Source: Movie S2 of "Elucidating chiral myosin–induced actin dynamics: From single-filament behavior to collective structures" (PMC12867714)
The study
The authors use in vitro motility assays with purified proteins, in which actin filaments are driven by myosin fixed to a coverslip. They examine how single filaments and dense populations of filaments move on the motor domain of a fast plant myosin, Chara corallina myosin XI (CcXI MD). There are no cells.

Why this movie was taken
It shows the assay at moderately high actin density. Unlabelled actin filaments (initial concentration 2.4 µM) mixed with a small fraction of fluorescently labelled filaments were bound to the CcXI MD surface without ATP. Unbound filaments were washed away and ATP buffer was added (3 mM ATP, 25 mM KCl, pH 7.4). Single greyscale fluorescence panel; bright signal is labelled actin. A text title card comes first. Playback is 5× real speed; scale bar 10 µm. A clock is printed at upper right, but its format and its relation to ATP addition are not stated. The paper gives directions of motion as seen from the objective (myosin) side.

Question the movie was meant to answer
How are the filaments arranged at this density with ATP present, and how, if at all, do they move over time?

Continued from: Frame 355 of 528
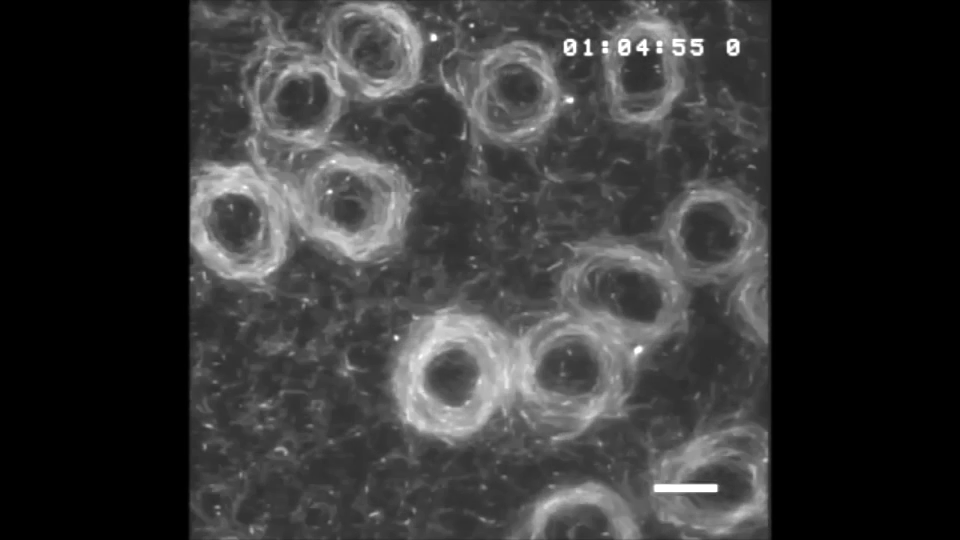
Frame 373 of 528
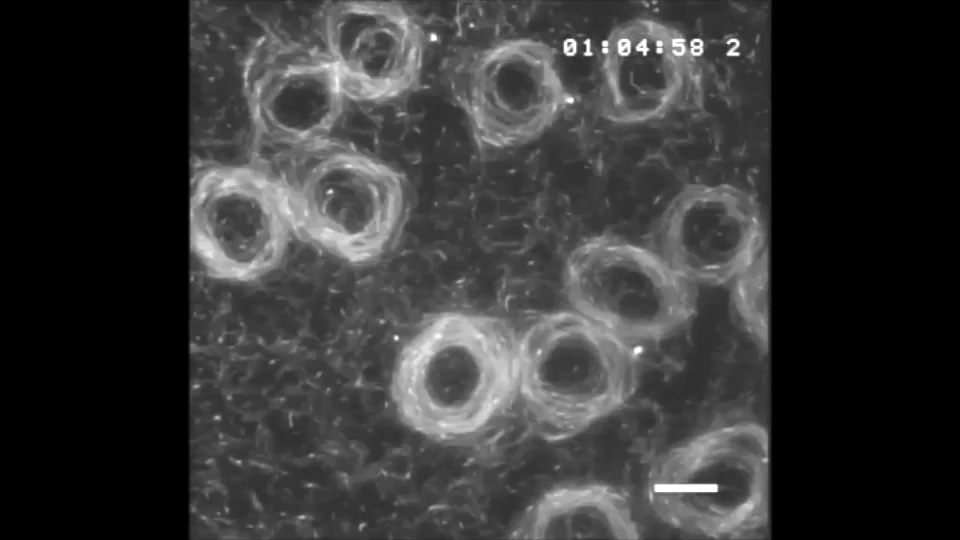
The upper-left rings become more closely linked at their edges while staying separate clockwise circuits. Where the small ring meets the one above it, strands thicken into a dense contact zone by about 2.6 s, running along the shared edge, and it is still there at 3.2 s. Both rings turn the same way, so opposing filaments meet here; they may be slowed, or two bands may simply overlap. Nested arcs also build above the ring below, and strands fill its contact with the left-edge ring, yet all the centres hold.

The strand along the small ring's left side persists in changing form, now for over 6 s in all. At about 3 µm/s one filament would have passed along its 10 µm by now, so more than one has probably used it. Its bright downward-moving actin has gone and fainter tracers seem to run the other way, with the ring's clockwise flow, so the link may carry two-way traffic.

Inside the topmost ring, filaments form a loop about 6 µm across, again showing that tight turning is possible within a wider ring. The hooked strand beside the upper-middle ring clears within about a second. The mesh stays unaligned.

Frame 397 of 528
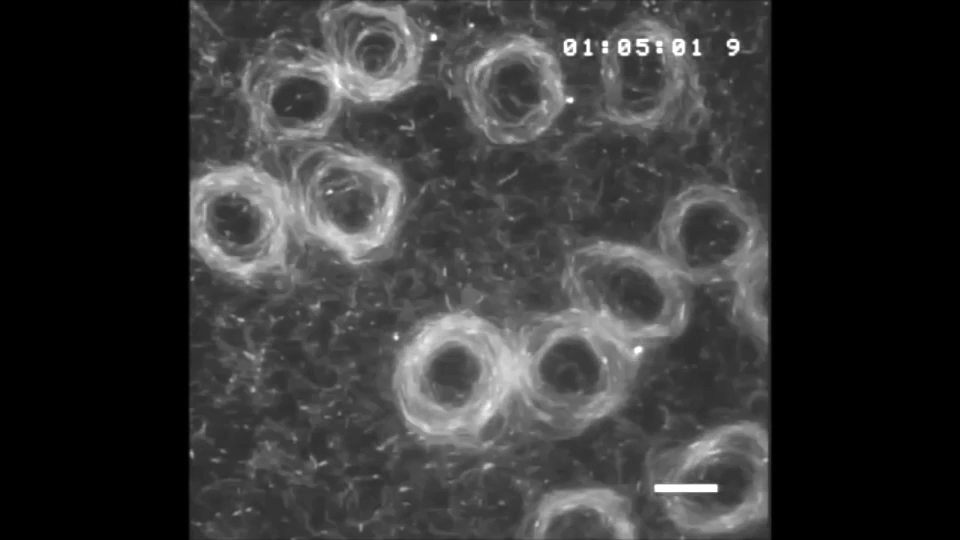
The rings keep their centres and their clockwise flow while filaments pile up where they touch and clear elsewhere, again fitting capture and escape. Between the central pair, the narrow gap fills over about 3.7 s, ending as a dense bridge that is brightest at the point of contact. The contact between the small upper-left ring and the topmost one stays dense throughout and ends more compact. Neighbours turn the same way, so opposing filaments meet at both contacts, yet neither pair fuses. Signal from two overlapping bands could add up to the same brightness, so a jam is not proven.

The small ring's side strand has cleared by the end, so that link was temporary. The 5–6 µm loop inside the topmost ring persists, though its strands rearrange. Its filaments appear to advance clockwise at nearly 3 µm/s, so in this time they cover about two-thirds of a lap: the loop is probably a small circuit sustained by gliding, though one slow passage cannot be fully excluded.

The upper-right ring's band grows fainter and looser. The mesh reshuffles without aligning.

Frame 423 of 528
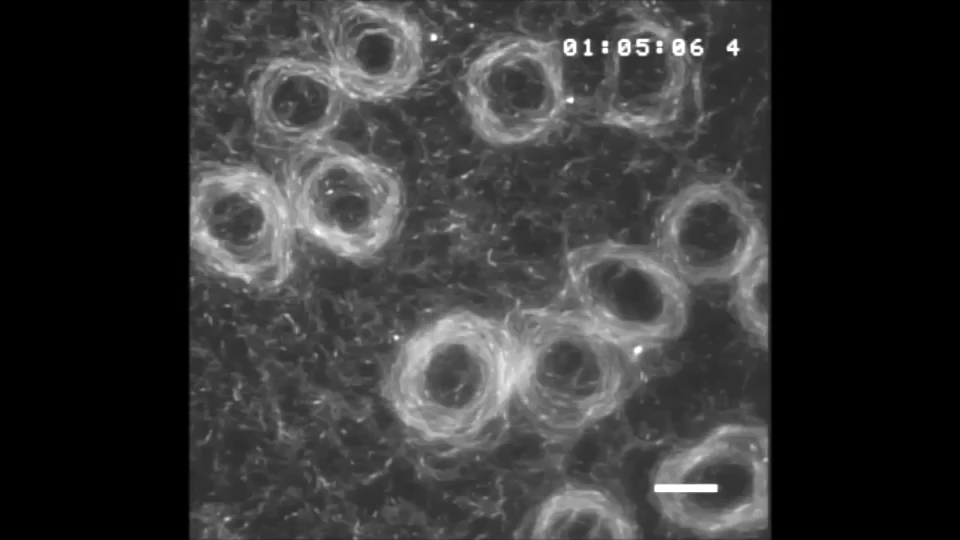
The rings redistribute filaments between their contacts, rims and interiors while their centres hold and clockwise flow continues, again fitting capture and escape. Over about 4.5 s, the dense contact between the small upper-left ring and the topmost one persists for roughly 2 s, then loosens as the small ring loses outer arcs and tightens, so it was not a permanent junction.

The central pair's bridge stays dense throughout. Within it, filaments on the two sides keep gliding in opposite directions at near normal speed, and the two lanes overlap in the middle. Opposing filaments can therefore share a contact without stopping, so overlap explains the brightness at least as well as a jam.

The left-edge ring's contact with its neighbour fills, then partly clears, while its right-hand strands extend into a blunt lower-right corner. Flow on that side runs down toward the corner, so these are probably filaments overshooting the bend.

In the topmost ring, the separate small loop gives way to a broad band around a clear, angular centre about 6 µm across. Filaments have probably filled the gap between the circuits, so a ring's inner edge can shift inward within seconds. The mesh stays unaligned.

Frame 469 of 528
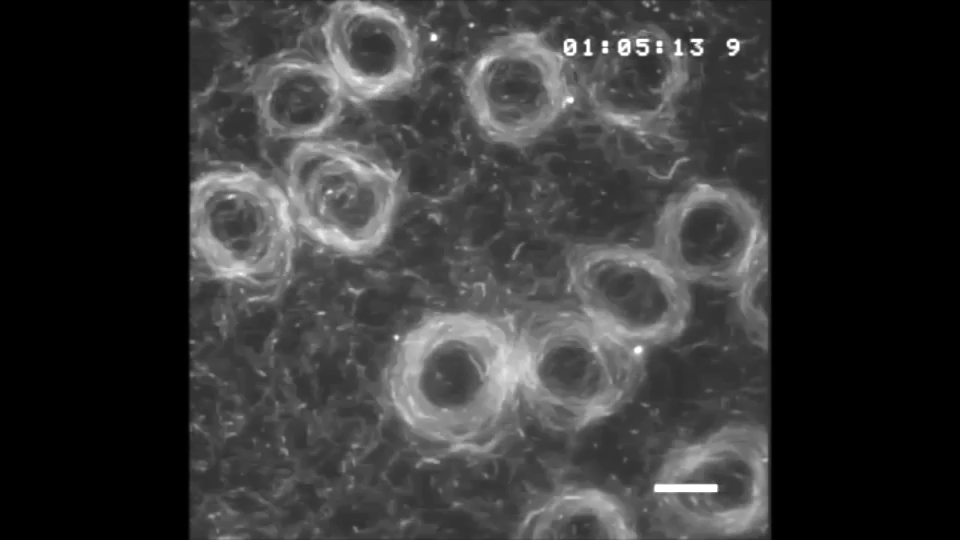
Filaments still organise at several scales, but only the established rings persist. Over about 7.5 s, more than half a lap for most rings, a faint loop roughly 7–8 µm across stands out in the open mesh near 2.5 s and is gone by 3.8 s. It could be a would-be ring with too few filaments to hold together, though chance alignment of curved tracers is possible.

In the ring just right of the left-edge one, curved strands fill the interior during the last 1–2 s and wind around its fixed bright spot, again showing tight turning inside a wider path. The spot may be snagging filaments.

The contact between the small upper-left ring and the topmost one loosens, becomes dense again by about 5 s, then opens, while the central pair's bridge stays dense. The upper-right ring ends loose, with a tail running rightward from its lower edge. That ring's flow carries filaments leftward there, so the tail is probably filaments arriving. Below it, one long labelled filament has just come into view by itself, the first whose whole length can be followed.

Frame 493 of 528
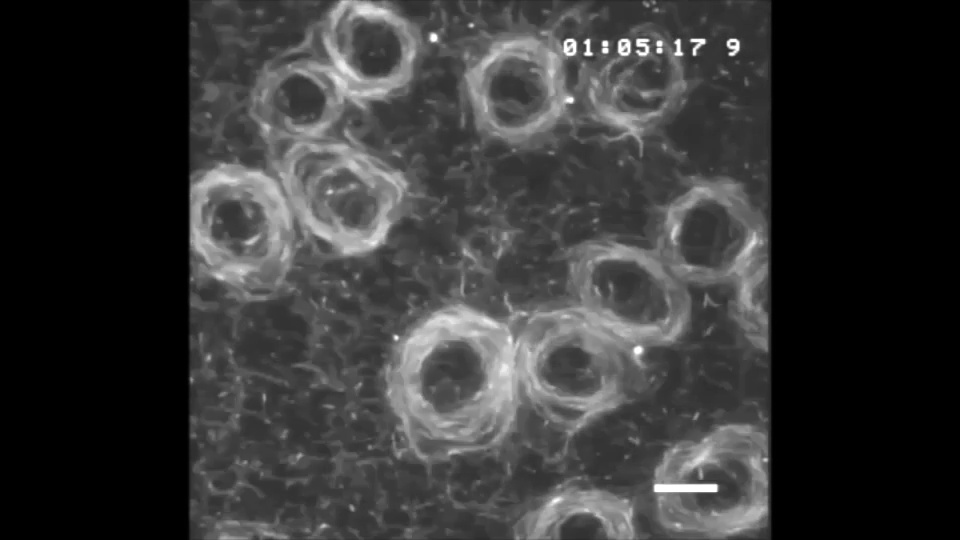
A single long filament glides under its own motor drive toward the upper-right ring and round its lower edge. It is about 10 µm long. It bends into a U, then its front turns up to touch the ring's lower edge by about 1.5 s and turns leftward along it, while the rest of the filament follows the same winding track. Its tail advances at about 3 µm/s, the speed of filaments in the rings, so it is neither snagged nor dragged, and its shortening outside the ring is simply its body following its front. Moving leftward along that edge, it runs with the ring's clockwise flow, which should favour alignment rather than rejection.

The central pair's bridge stays dense until about 3 s, then thins to a narrow contact, so it too was temporary. In the ring just right of the left-edge one, an inner circuit around the fixed spot persists while dark gaps open between it and the upper-left outer strands, probably reflecting filaments using separate tracks. Ring centres hold, and the mesh stays unaligned.

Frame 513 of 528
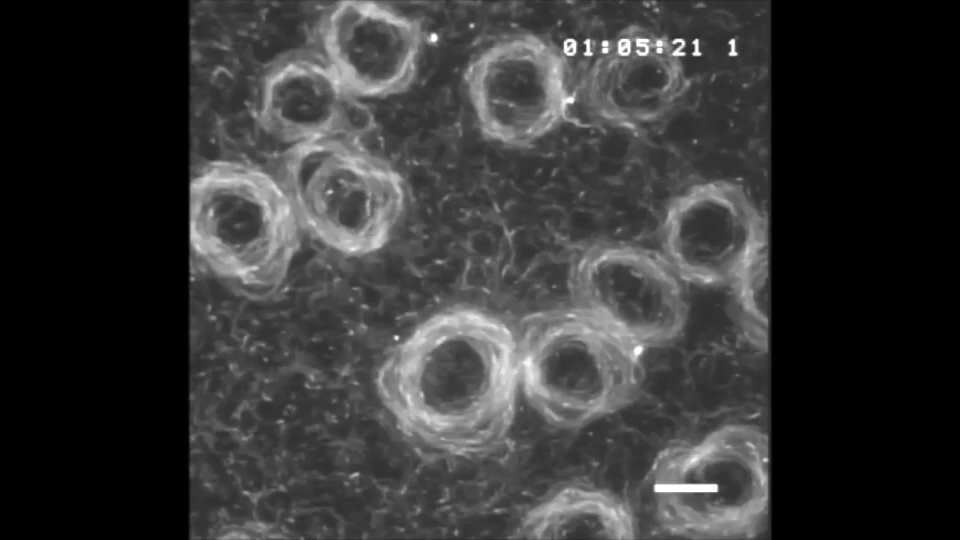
The long filament skirts the upper-right ring instead of staying in it. It straightens, glides leftward along the outside of the lower edge, and reaches the stuck spot beside the upper-middle ring with its front by about 2.3 s. Its tail moves at about 3 µm/s, normal gliding speed for this motor domain, so meeting the ring did not slow it. It ran with the clockwise flow yet was not captured, perhaps because this loosened ring has too few filaments to hold it to the bend. Its front now meets the upper-middle ring's right flank, where that ring's own filaments come the opposite way.

In the ring just right of the left-edge one, the dark gap at upper left widens as filaments settle into a rounder inner circuit beside separate outer arcs. A loop about 4–5 µm across persists for at least 2 s where this ring's two upper neighbours meet, again fitting tight turning, though crossing strands could enclose the same space. Ring centres hold, clockwise flow continues in all of them, and the mesh stays unaligned.

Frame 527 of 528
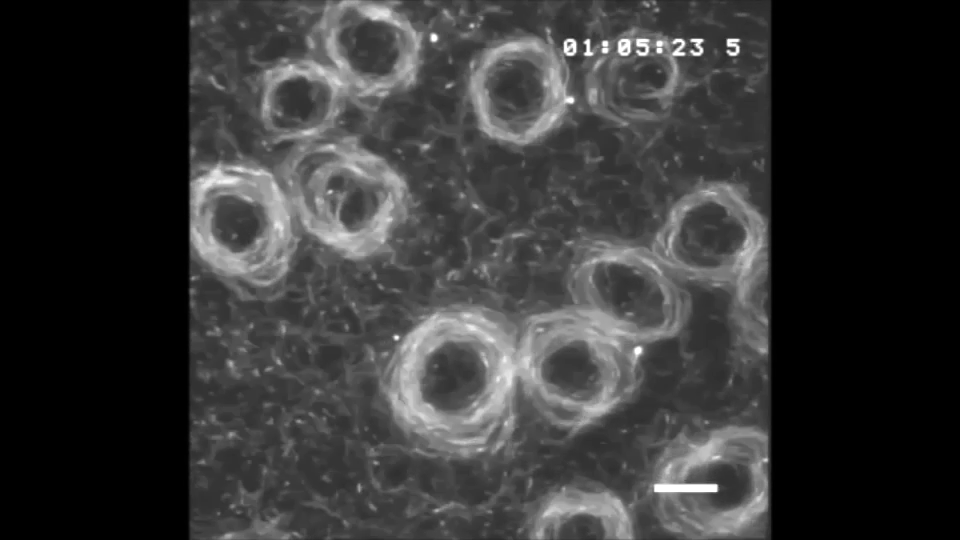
The rings end as they began, stable paths with filaments still circulating clockwise at about 3.4 µm/s. Over this 2.4 s, the brightest ring's pointed left shoulder persists for about 1.6 s, then clears to leave a rounder rim, so its stray outer filaments have escaped or moved inward. The upper-right ring instead loosens: its right side opens and strands briefly trail rightward, as crowding there is probably too low to keep filaments on a shared path. What remains is mainly a small inner circuit that still turns clockwise.

The tail of the long filament follows its front past the stuck spot within about a second and disappears against the upper-middle ring's right flank, so whether it joins or passes is not shown.

In the ring just right of the left-edge one, strands beside the fixed spot now divide the interior, suggesting tighter circuits within the wider path. The small loop between its upper neighbours is no longer distinct.

Across roughly a minute, time for four to five laps, ring centres hold while the mesh never aligns. A turning bias plus collisions probably sustains this coexistence of ordered rings and disordered mesh.

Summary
Surface-bound myosin XI motor domains, fuelled by ATP, should push actin filaments along with their minus ends leading. The labelled filaments are tracers for a mostly unlabelled population. When actin first appears (frame 181, clock about 01:04:26), it has already sorted into about a dozen rings, most roughly 17–21 µm across, within a sparse, unaligned mesh, so ring assembly was missed. Over the next 57 s, until 01:05:23.5, ring centres barely move while their filaments circulate clockwise as displayed at about 3.4 µm/s, some four to five laps. Motion is similar in linear speed across each band, so the rings do not turn as rigid bodies. A minority of tracers, about one in eight, runs counterclockwise at the same speed. Outer arcs fray and clear, a bundle leaves the upper-middle ring along a tangent (frames 257–293), and inner circuits form and disappear. The central pair's contact becomes a dense bridge by 01:05:01.9 (frame 397), then thins again by frame 493, and the two never fuse. The rings are therefore self-renewing paths, probably kept by a turning bias, collisions between neighbours, and exchange with the mesh. Mesh filaments glide at about the same speed but never align, so order stays local.

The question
The movie answers it. Dense rings coexist with a disordered mesh from frame 181 to frame 527, and filaments in all ten well-seen rings advance clockwise throughout, at 3.2–3.6 µm/s in almost every interval. The upper-right ring, partly hidden by the clock, gives the weakest reading. Single tracers can be followed for most of a lap. The speed fits the motor domain alone (4.7 µm/s at 25 °C [PMC8872768]), not the faster full-length motor, and a long free filament passing the upper-right ring moves at about 3 µm/s (frames 463–517). Clockwise is as displayed, which the paper gives as the objective side. How the rings form is not shown, nor is the cause of the turning bias.

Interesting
1. Touching rings stay separate, though their contacts fill and clear (frames 397–493). Both neighbours turn clockwise, so filaments at the central contact run in opposite directions in adjoining, partly overlapping lanes, and both keep moving. That argues against a complete jam. I am confident of the opposed flow, unsure whether it is what prevents fusion. Two-colour filament tracking at contacts, with polarity marked, would separate crossing from overlap.

2. Filaments inside some rings circle more tightly, on loops about 5–7 µm across (frames 315, 397, 527). In the companion sparse movie, single filaments turn clockwise on a radius of roughly 3 µm, so crowding may hold the ring band wider than the natural path. Mesh filaments in this movie turn clockwise only slightly more often than not. Confidence is moderate. Measuring path curvature against filament density and length would test this.

3. The upper-right ring loses about half its labelled actin while others lose less or none (frames 397–527). It may have fallen below the local density needed to hold filaments together; a long filament moving with its flow skirted it without being held. The loss is clear but the cause is a guess, because only tracers are seen and the clock covers part of the ring. Longer recordings with total actin labelled would show whether loss of filaments precedes collapse.

